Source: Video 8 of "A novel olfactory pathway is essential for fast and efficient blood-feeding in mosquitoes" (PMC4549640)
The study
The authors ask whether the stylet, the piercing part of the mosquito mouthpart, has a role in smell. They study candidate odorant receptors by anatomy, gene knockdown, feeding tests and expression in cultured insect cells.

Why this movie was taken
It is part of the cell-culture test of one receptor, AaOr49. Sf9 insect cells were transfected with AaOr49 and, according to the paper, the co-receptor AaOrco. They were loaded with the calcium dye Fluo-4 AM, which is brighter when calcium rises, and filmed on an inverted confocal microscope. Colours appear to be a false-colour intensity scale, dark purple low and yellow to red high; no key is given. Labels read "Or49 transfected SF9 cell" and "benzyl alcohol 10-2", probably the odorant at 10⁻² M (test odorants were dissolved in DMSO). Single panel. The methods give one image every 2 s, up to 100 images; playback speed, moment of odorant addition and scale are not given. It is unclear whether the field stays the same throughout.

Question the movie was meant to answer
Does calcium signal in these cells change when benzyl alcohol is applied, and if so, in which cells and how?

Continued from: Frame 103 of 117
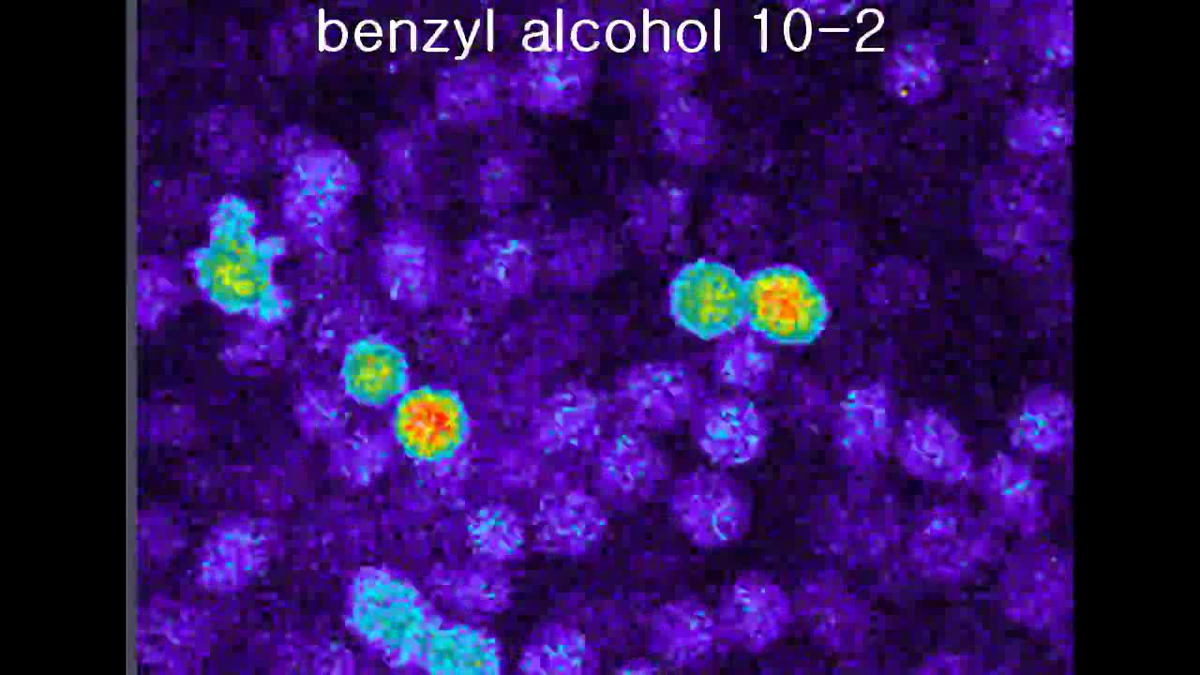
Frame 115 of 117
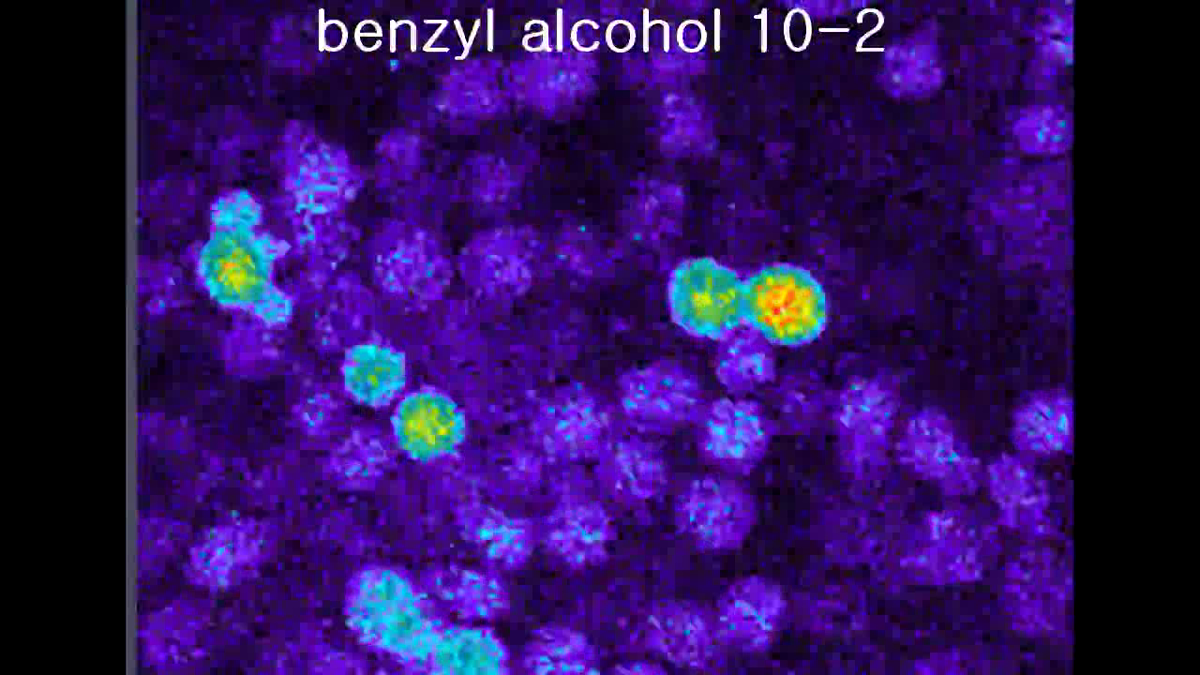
Fluo-4 signal is still falling in both cells of the brightest pair, now together. The lower cell steps down from an already reduced level to mid-range, still slightly above its resting brightness. Its upper partner dims to clearly below the level it held before benzyl alcohol. Pumps can return calcium to rest, but a cell that was steady before should not fall below it for that reason alone, so the upper cell has probably lost dye or partly left focus; both outlines are also narrower. Neither cell shows blebs.

The upper-right pair barely changes, so its right partner is now the brightest cell. Because these cells share the same illumination and bath, bleaching or odorant dilution alone cannot readily explain why only one pair declines; each cell's remaining entry, pumping or membrane integrity must differ. The far-left cell keeps its lobes without clear retraction, and its body stays bright, consistent with lasting injury but not rupture. The late responder is no longer distinguishable.

Many dim cells still hold a signal about twice their resting one, small on the display but not absent. That makes a response limited to a transfected subset harder to claim, and without receptor-free or solvent controls here, AaOr49 cannot be credited over chemical stress.

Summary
Sf9 cells carrying AaOr49 and AaOrco could form odorant-gated channels that admit calcium, which Fluo-4 reports; pumps and stores would then lower it. Through frame 25 the culture was quiet, although a few cells, mainly two touching pairs, were already bright. At frame 28 the cells shifted without brightening, probably because added liquid pushed them. By frame 31 the label named benzyl alcohol and the moderately bright cells brightened during another shift. The far-left cell and the one above it had risen by frame 43. The brightest pair climbed to the display ceiling by frame 73; the right partner of the upper-right pair rose and stayed high, and a touching pair near the bottom nearly doubled between frames 43 and 88. From about frame 46 to 80 the dim cells also roughly doubled their low signal, while the gaps grew hazier. Late on, cells parted ways: the far-left cell blebbed, the brightest pair declined, its upper cell to below its resting level, and the cell above the far-left one vanished. The picture changes only every third frame; if these are consecutive 2-s images, the movie spans about 80 s.

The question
Partly answered. Fluo-4 signal rises after the benzyl alcohol label appears. The rise is large in both bright pairs, the far-left cell, its upper neighbour briefly, and the bottom pair. It is small on the display, but similar in proportion, in most dim cells. Frames 1 to 25 give the quiet baseline, 31 to 80 the rises, and 80 to 115 the divergence. Calcium increase is the likeliest reading for the strong risers, because staggered gains and opposite courses are poorly explained by one focus shift. For the dim cells, haze and sharper focus contribute by an unknown amount. Movement, dye loading, a saturated display and a colour scale without a key make amplitudes unreliable. Without expression marking or receptor-free and solvent controls, the movie cannot show that AaOr49 caused the rise.

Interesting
First, the strongest absolute rises came in cells already bright, but dim cells gained about as much in proportion. I am confident of both. This looks more like unequal dye load plus a widespread response than like an all-or-none transfected subset, though broad expression at differing levels would also fit. The paper's AaOr8 and 2-ethyl-1-hexanol movies also show rises in cells that were bright beforehand. The gap haze appears in the other AaOr49 movie but hardly in the two AaOr8 ones. A ratiometric dye, tagged receptor and solvent control would separate these.

Second, touching partners behaved differently: the right cell of the upper-right pair outgained the left, and the brightest pair declined in sequence. I am fairly sure of the divergence, which argues against free calcium sharing, but not that these are sisters. Lineage tracking, expression tags and calcium-free medium could test whether inheritance, channel number or stores set each course.

Third, several signs point to injury: persistent blebs on the far-left cell, slight widening of other bright cells, and cells fading below their resting signal. Blebbing is probable; dye loss is likely but could be movement out of focus. Benzyl alcohol is a known membrane fluidiser (PMC10547480). A dose series in untransfected cells, with a membrane-integrity dye and calcium chelation, would test toxicity and calcium dependence.

